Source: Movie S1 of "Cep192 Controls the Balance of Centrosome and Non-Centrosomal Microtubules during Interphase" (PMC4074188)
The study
The authors use siRNA to deplete Cep192 from cultured human cells, mainly the U2OS osteosarcoma line, and ask what the protein does in interphase, looking at microtubule organisation and dynamics, centrosome composition, cell shape and cell movement.

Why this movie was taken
It is the control for the live-cell part of the study. It shows one living interphase U2OS cell expressing EB1-GFP and treated with control siRNA; a separate movie shows a Cep192-depleted cell. EB1-GFP (white on black) binds the growing plus-ends of microtubules, so each growing end appears as a small bright comet. Single panel, spinning-disk confocal; the paper says its confocal images are maximum projections of the captured Z planes. According to the methods, frames are 3 s apart for 3 min, starting 72 hours after siRNA treatment. No clock or scale bar is visible.

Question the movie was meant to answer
In a control interphase cell, where do growing microtubule ends appear, in which directions do they travel, and how are they arranged in the cell?

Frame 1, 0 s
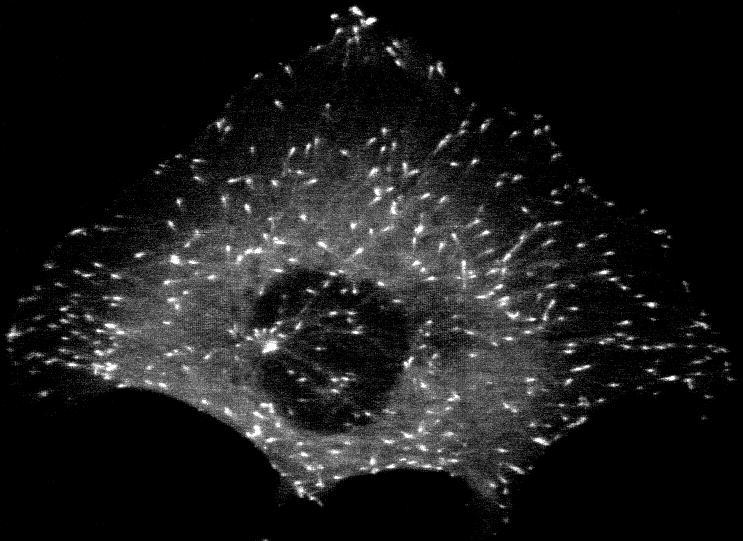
This U2OS cell is in interphase and is building microtubules throughout its cytoplasm. Microtubules are polarised tubulin polymers. In many cultured cells, γ-tubulin complexes at the centrosome nucleate and often anchor their minus ends, while the plus ends grow outward and switch between growth and shrinkage. EB1 recognises the recently added, GTP-like tubulin at a growing plus end and leaves as that lattice matures, so each EB1-GFP comet reports one growing end; shrinking or paused ends are mostly unmarked. In mitosis, Cep192 recruits pericentriolar material and promotes nucleation; the study asks what it does in interphase, and this control cell provides the baseline.

One compact EB1-GFP focus beside the nucleus, with short comets and faint tracks fanning from it, is probably the centrosome acting as an active nucleation site. Hundreds of other comets fill the cytoplasm out to the cell margin. Many are elongated along lines running outward, and they crowd into the protruding corners, consistent with a largely radial array, though one frame cannot prove direction or where each microtubule began. The nucleus largely excludes EB1-GFP; comets across it probably lie above or below, merged by the projection. The cell is well spread, with concave edges between its lower corners, probably adhesion-anchored.

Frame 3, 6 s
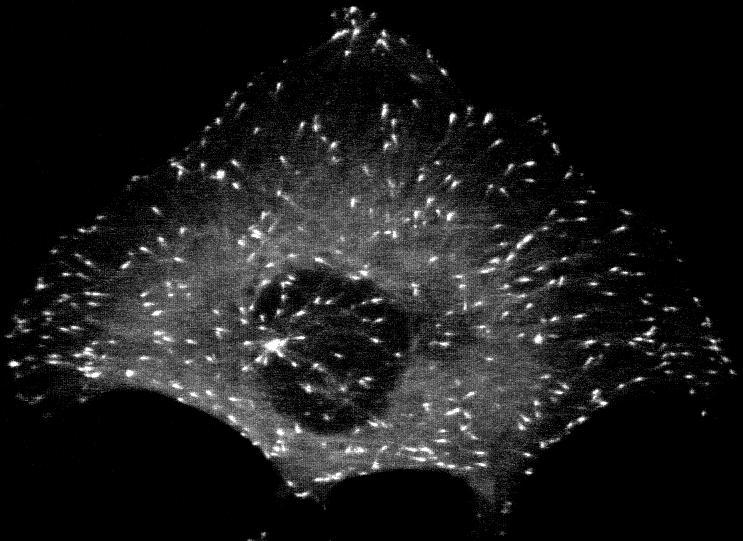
The centrosome is launching new microtubules in several directions, which strengthens the earlier reading of the focus as a nucleation site. It changes from a compact spot to a star of short EB1-GFP spokes, and by 6 s separate comets surround it. Probably its γ-tubulin complexes seed microtubules almost continuously, although some of the central signal may be EB1 held at the centrosome itself.

Direction can now be read for a few ends. At least two comets overlying the nucleus advance steadily away from the centrosome, each by roughly 5–7% of the nuclear width per 3 s, as expected for plus ends adding tubulin. At that pace, ends leaving the centrosome now could not reach the margin within 6 s. The peripheral comets therefore report longer-established microtubules, rescued ends or non-centrosomal starts, which are not separable here. Along the lower concave edge, several comets lie parallel to the margin, so microtubules there probably bend along the cortex. The cell outline barely changes.

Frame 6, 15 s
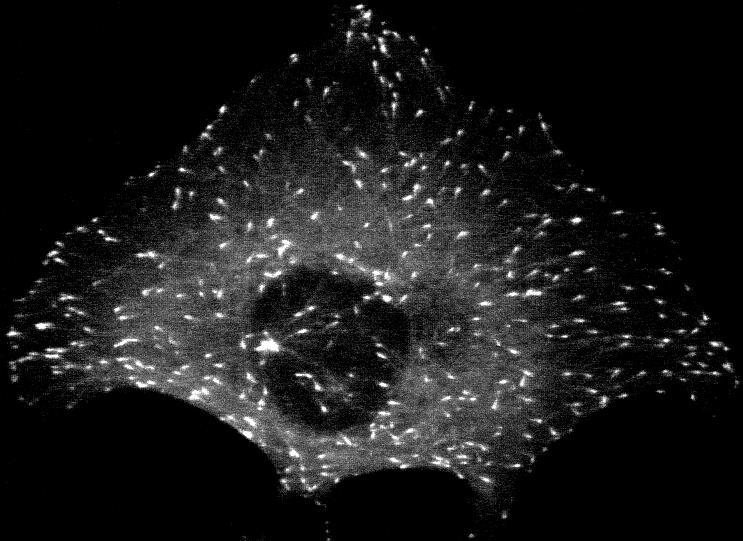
The centrosome keeps seeding microtubules while staying in place beside or over the nucleus. Its EB1-GFP outline tightens at 9 and 12 s, then broadens with short spokes at 15 s, so the earlier star was one phase of a fluctuating output. The core stays bright throughout, which fits some EB1 held there or many short ends overlapping.

Across the nucleus, ends leaving the centrosome follow one another along at least two shared paths, still advancing about 7% of the nuclear width per 3 s. New microtubules probably grow beside older ones, which may guide them; one hooked comet at 15 s suggests that an end was deflected.

Toward the upper corner, several comets form a single file heading outward, extending this pattern to a protrusion. Margin comets remain plentiful without steadily accumulating and the cell edge barely moves, so arriving ends probably pause or undergo catastrophe and lose EB1, though shrinkage itself is unlabelled.

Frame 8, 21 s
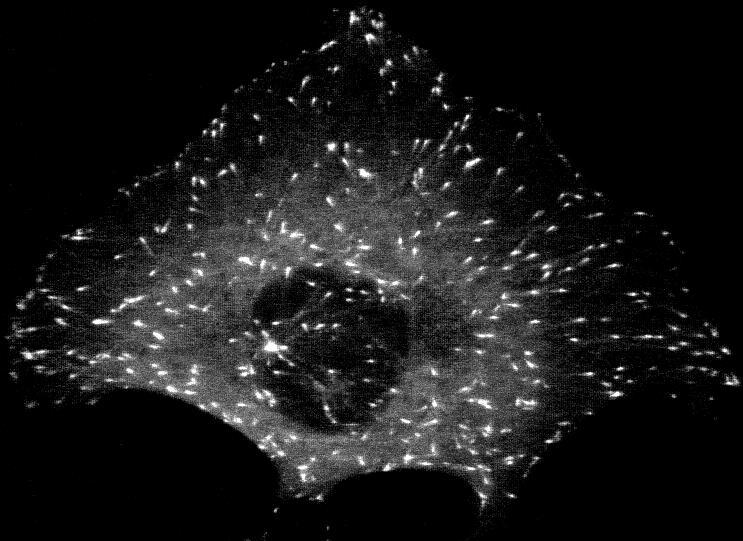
The centrosome releases a fresh cohort of microtubules in nearly all directions. At 18 s its EB1-GFP signal swells into a dense star; by 21 s the core is smaller, with longer spokes and separate comets around it, including on the side facing the nearby margin. This probably reflects several closely timed nucleation events around a persistent source, although movement between focal planes could add to the fluctuation.

Across the nucleus, two successive ends keep following the same upward path at about the earlier pace, strengthening the idea of shared routes. Below, faint EB1-GFP lattice signal outlines a curved path that ends near the nuclear rim, so growth is not strictly straight; contact with the nucleus or other filaments could bend it.

Toward the right-hand margin and protrusion, many comets trail fainter tails toward the cell interior, as expected for outward plus-end growth. The single file toward the upper corner has largely broken up, while comets remain at its tip, so arrivals there probably come in uneven groups.

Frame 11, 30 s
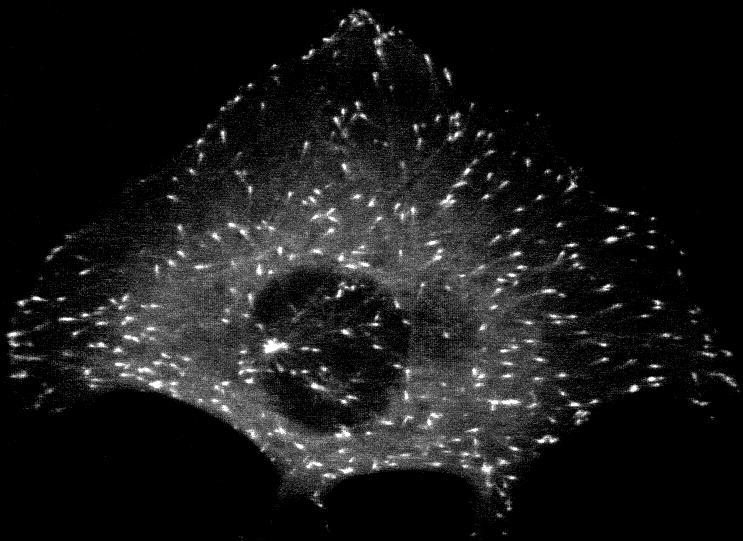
The centrosome keeps supplying microtubules in uneven bursts, and some of its output now forms a clear procession. Its EB1-GFP signal is large and irregular at 24 s, compact with a few spokes at 27 s, and broader with fewer obvious spokes at 30 s. A pair of ends leaves it straight across the nucleus, one close behind the other, each advancing about 7% of the nuclear width per 3 s. Growth there therefore looks steady, and the bursts more likely reflect when microtubules start or escape than how fast they grow.

Several more ends line up along a diagonal path toward the lower far side of the nucleus, probably following older microtubules. The curved lattice signal seen there at 21 s is gone by 24 s, so that microtubule may have stopped growing and lost EB1, shifted or depolymerised. Beside the nucleus, a hooked EB1-GFP track appears only at 27 s, hinting at sharp bending.

A new file of comets lies below the upper corner, supporting arrival in groups, while the cell edge stays nearly still.

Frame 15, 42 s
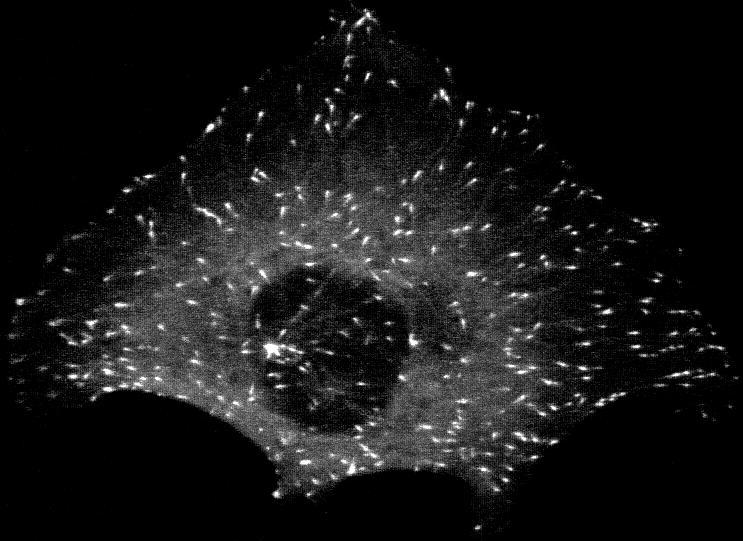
The centrosome goes through another weak-to-strong cycle while microtubules elsewhere keep growing outward at a steady pace. Its EB1-GFP focus is small at 33 and 36 s, enlarges at 39 s and shows short spokes by 42 s, mostly over the nucleus. A straight faint line from near the centrosome toward the upper nuclear rim persists across this interval. It is probably weak EB1-GFP on older lattice, perhaps a bundle that new ends follow.

Shared routes also occur far from the centrosome. Beyond the nucleus, on the side away from the centrosome, three closely spaced ends move outward in a row from 36 to 42 s, each by roughly 7–10% of the nuclear width per 3 s, so growth speed is similar there. Where those microtubules began is not visible.

By 42 s, elongated comets line the right-hand concave edge, supporting the idea that microtubules bend along the cortex. A file again points into the upper corner, while the cell outline stays nearly fixed.

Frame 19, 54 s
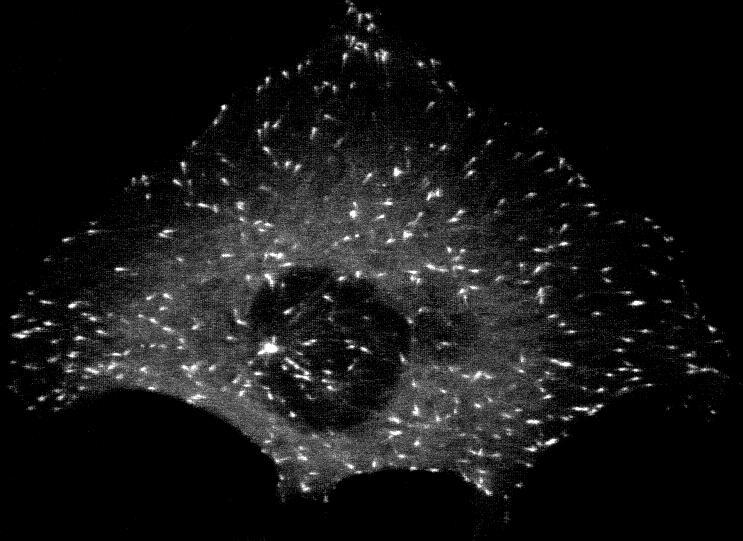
The centrosome releases its clearest burst so far, mostly over the nucleus. EB1-GFP gathers just beside the focus at 45 s and becomes a many-spoked star by 48 s. Long spokes reach toward the lower far side of the nucleus at 51 s, and by 54 s the core is compact, with a staggered group of separate comets beyond it. This sequence fits closely timed nucleation or release followed by steady elongation; simple flicker of centrosome-held EB1 would not produce the travelling group.

Microtubules also appear to follow the nuclear surface. A thin EB1-GFP line hugs the rim opposite the centrosome around 48 s, and one end there seems to slide along it at roughly the usual pace, so the nucleus probably deflects or guides growth. The line toward the upper rim remains, with comets along it, supporting the bundle idea.

At the upper corner, the file gives way to clusters near the tip by 51–54 s while the edge holds still, again suggesting grouped arrival without protrusion.

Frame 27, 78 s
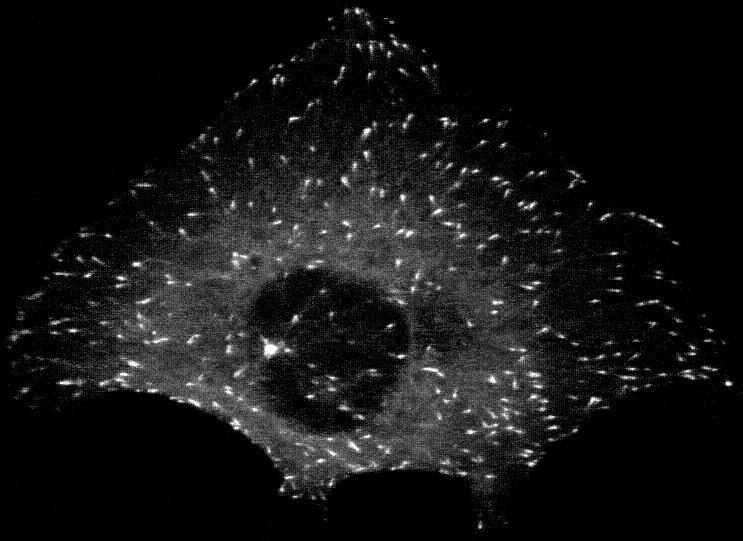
The centrosome follows its burst with a second release, falls quiet, then sends out a smaller group. Its EB1-GFP star re-forms at 57 s and is still many-spoked at 63 s, reaching into the cytoplasm as well as over the nucleus. By 66–69 s the focus is compact; a few spokes return at 72 s, and at 75–78 s it is compact again. The core is saturated in this recording, so its brightness cannot show how much EB1 or how many very short ends it holds; spokes and separate comets are the better guide to release.

The released ends do not all travel straight. Over the lower nucleus they crowd together at 57 s, form a tangle of crossing and curved tracks at 63–75 s, and are scattered by 78 s. Those microtubules probably bend around the nuclear surface or older filaments, although projection may overlay different heights, and a faint fixed patch there, perhaps a nucleolus, adds to the crowded look.

At the right-hand upper margin, comets lie end to end in an arc along the edge at 72–78 s, the clearest sign yet that microtubules curve along the cortex. At the upper corner, the tight tip cluster gives way to a fan of separate, outward-pointing ends. A comet also lies in the narrow lower process, so growing microtubules reach it too.

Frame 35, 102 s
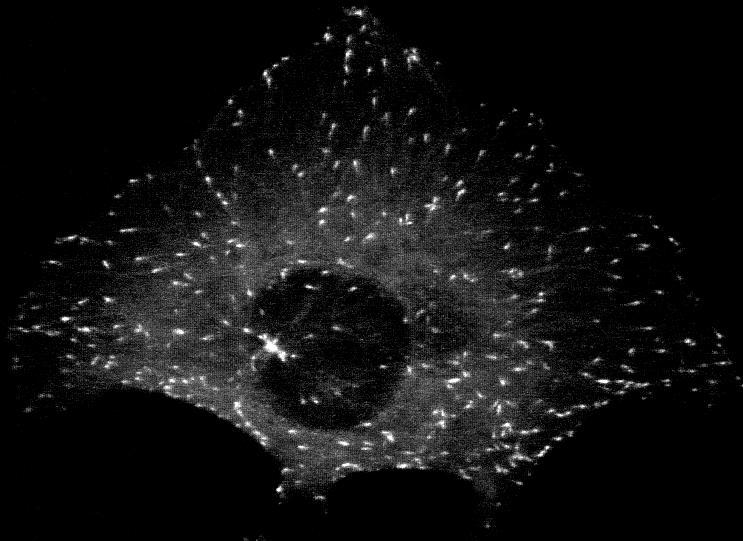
The centrosome goes through another round of seeding and release, this time sending most of its microtubules into the cytoplasm away from the nucleus. Short EB1-GFP spokes appear at 81 s and become a broad star by 87 s, with far more spoke signal on the cytoplasmic side than over the nucleus. By 90–93 s the core is compact again, with a fan of separate comets around its cytoplasmic side and only a few strung toward the lower nucleus. A new many-spoked star forms by 99–102 s, reaching both ways. The centrosome therefore can supply both directions, and the heavy output over the nucleus around 48–54 s was temporary.

The tangle over the lower nucleus thins by 90 s, as expected if those ends moved on or stopped growing and lost EB1. Near the upper left margin, a curved file of comets recurs from 90 s and is clear at 102 s, suggesting another shared route. The end-to-end arc at the right upper margin has gone, while comets line the lower right concave edge: cortical tracks seem persistent, but growth along them is intermittent.

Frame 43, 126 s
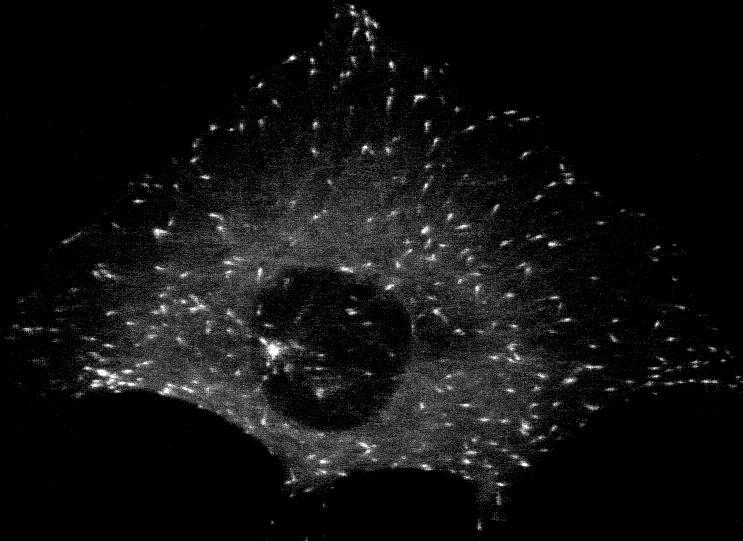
The centrosome now feeds a procession into the cytoplasm while also launching microtubules across the nucleus. From about 105 to 126 s, spokes and separate comets repeatedly follow one oblique route out of its cytoplasmic side, another shared path and a clear case of centrosomal ends entering the cytoplasm. On the other side, its EB1-GFP star resolves by 111 s into a long straight spoke over the nucleus, and by 117 s a loose train of separate comets lies beyond it. A new many-spoked star at 123 s gives way to a compact core with a spray of short streaks by 126 s. A tight knot over the lower nucleus at 123–126 s probably marks ends crossing or bending together there.

Microtubules also keep following curved surfaces. A thin EB1-GFP line hugs the far nuclear rim by 126 s, with an arched track ending in a comet just beyond it, which strengthens the guidance idea.

Comets converge along the left concave edge and crowd near its outer corner, while an end-to-end row returns at the upper right shoulder. Several reach the narrow lower process. The number of ends in the lower right cytoplasm falls only slightly, within its usual fluctuation, and the cell outline changes little.

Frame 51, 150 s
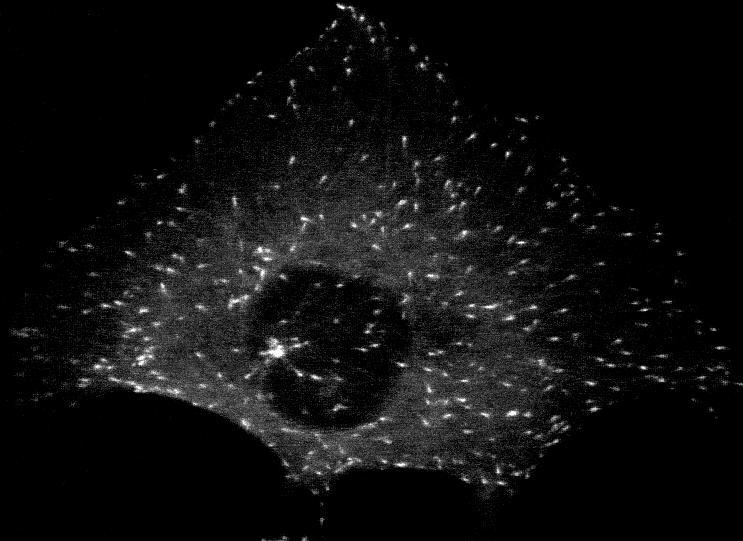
The centrosome runs through another release and reload while microtubules it may have launched earlier pass the side of the nucleus. A row of ends leaves it across the nucleus at 129 s, its EB1-GFP focus is most compact around 132–135 s, and it is a spoked star again by 141–144 s. By 150 s long spokes extend into the cytoplasm as well as over the nucleus, supporting output in both directions.

Comets gather along the upper nuclear rim on the centrosome's side at 147 s and form an oblique chain pointing outward by 150 s. At the usual pace, the nearer of these could have been released around 129–135 s, although their origin is not directly traced. One end appears to run the other way, from the far upper rim inward across the nucleus at 135–150 s, so not every microtubule there points away from the centrosome.

The knot over the lower nucleus separates into elongated streaks that move toward its lower rim, then fade. The straight line toward the upper rim carries a comet at 138 s, and a faint, slightly displaced trace of it remains to 150 s, so the possible bundle probably persists.

At the upper corner the inner files thin while comets line its edges, and the outline stays nearly fixed.

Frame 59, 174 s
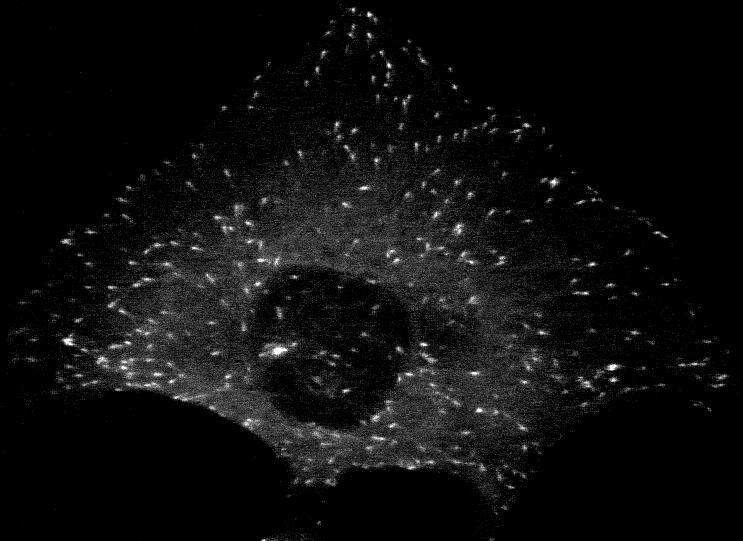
The centrosome finishes one release and enters a quiet phase, while microtubules already growing refill the upper protrusion. At 153 s its EB1-GFP star carries long spokes, one reaching into the cytoplasm below and away from the nucleus; by 159 s separate ends lie along that line, so at least some cytoplasmic microtubules come from this source. Spokes persist over the nucleus at 162 s, with a column of ends up the adjacent rim, but by 171–174 s only a bright, slightly elongated core with few spokes remains. Small curved tracks over the lower nucleus at 174 s again suggest bending there.

Toward the upper corner, comets repopulate the interior and by 174 s form files converging on the tip, while another oblique row points toward the right shoulder. Ends packed near the left corner around 162–165 s later spread out. The outline barely changes. Overall, this control cell shows a persistent, fluctuating centrosomal source within a largely outward-growing array, though the origin of most peripheral ends remains untraced.

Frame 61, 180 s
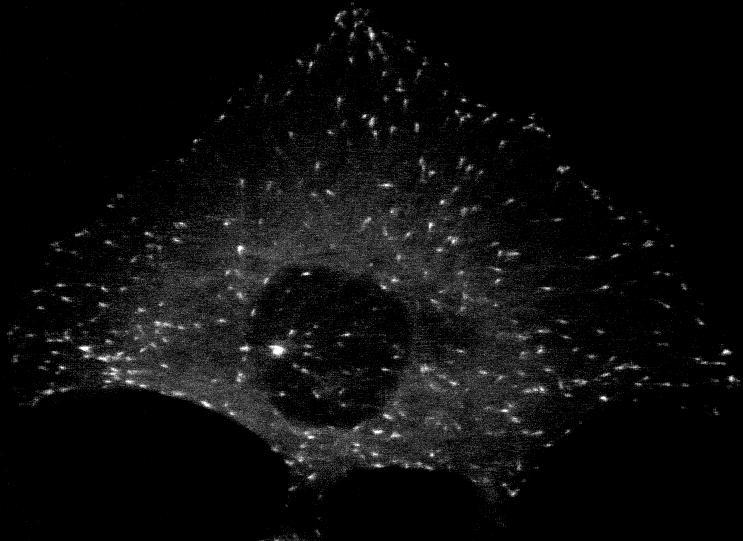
The centrosome ends the recording by releasing another cohort, so the quiet phase noted at 174 s was brief. Its elongated EB1-GFP core sends short streaks over the nucleus at 177 s. By 180 s the core is compact and very bright, with a loose fan of separate comets on its nuclear side and one just off its cytoplasmic side. At the usual pace, those ends would have left at about 171–174 s, when few spokes were visible. Starts are therefore probably hidden within the bright core. The curved tracks over the lower nucleus fade into scattered comets.

In the upper protrusion, the converging files reach the tip and bunch there by 180 s, while another group follows behind. The oblique row toward the right shoulder disperses as comets gather along that edge. The outline still holds, so most arriving ends probably stop or shrink rather than push the membrane forward. Over three minutes, this control cell has sustained centrosomal supply and mainly outward growth, bent along the nucleus and concave edges.

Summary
This interphase U2OS cell maintains its microtubule array by continually starting new microtubules and extending plus ends outward. EB1-GFP marks only the growing ends. The centrosome, at the nuclear edge, is a persistent source with uneven visible output. Its EB1-GFP focus forms stars of spokes, as at 21, 48 and 99–102 s, then often becomes compact with separate comets beyond it, as at 54 and 180 s. Output goes over the nucleus (48–54 s) and into the cytoplasm (84–93 and 105–126 s). γ-Tubulin complexes there probably nucleate these microtubules, though neither they nor the minus ends are labelled. Tracked ends advance about 7% of the nuclear width per 3 s, near the centrosome and far from it, so the fluctuations more likely reflect start or release timing than growth speed.

Ends follow one another across the nucleus (30 s), cross or bend over its lower part (63–75 s) and track the concave margins. The upper corner always holds several ends, yet the cell outline barely changes. Most arriving ends therefore probably pause or shrink. The signal dims steadily to about half from the first frame, as expected for bleaching, but the number of growing ends stays near 400, so growth does not run down.

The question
Growing ends appear throughout the cytoplasm, with one concentrated source at the presumed centrosome. They travel mainly outward: about four in five tracked ends head away from the centrosome and fewer than one in ten head back toward it. Together they form a largely radial array that bends along the nucleus and the concave edges. The movie answers this partly. Arrangement is clear in single frames (0, 21, 126 and 180 s), and centrosomal emergence across 0–6, 24–30, 48–54, 84–93 and 153–159 s. Where most peripheral ends began remains unresolved. Outward traffic about one nuclear width from the centrosome is roughly three times that close around it, so many ends there probably are rescued microtubules or non-centrosomal starts rather than unbroken growth from the centrosome; crowding near the focus may hide some. In RPE1 cells most non-centrosomal nucleation occurs at Golgi membranes [PMC9879976]. This control alone cannot show what Cep192 does, although the companion depleted cell shows no comparable persistent focus.

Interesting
1. Centrosomal output fluctuates (48–54, 99–102, 141–150 s), with no regular period. Counts of separate ends just beyond the focus vary no more than random, independent starts would give, so grouped nucleation is not shown. I am fairly sure of the fluctuation, unsure that it needs a special cause. Faster volumetric imaging with a γ-tubulin marker, tested against random emission, would decide.

2. Successive ends share paths, and some curve along the nuclear rim (30, 48, 105–126 s). A straight line toward the upper nuclear rim persists for most of the movie. New microtubules may follow older ones, actin or intermediate filaments, or be deflected by the nucleus. Shared paths are moderately certain; the guide is unknown. Dual imaging of EB1 with tubulin, actin or vimentin, plus filament disruption, would test it.

3. The upper tip holds a nearly constant handful of growing ends (about 5–13) while the files feeding it come and go, and the edge barely moves. Adhesions or cortical factors may capture or limit microtubules there; in other cells, CLASP-containing complexes gather around focal adhesions and hold plus ends at the margin [PMC4995097]. Occupancy is clear; capture is a guess, since narrowing alone could concentrate ends. Imaging tubulin with paxillin, then depleting CLASPs, would test whether ends dwell there.

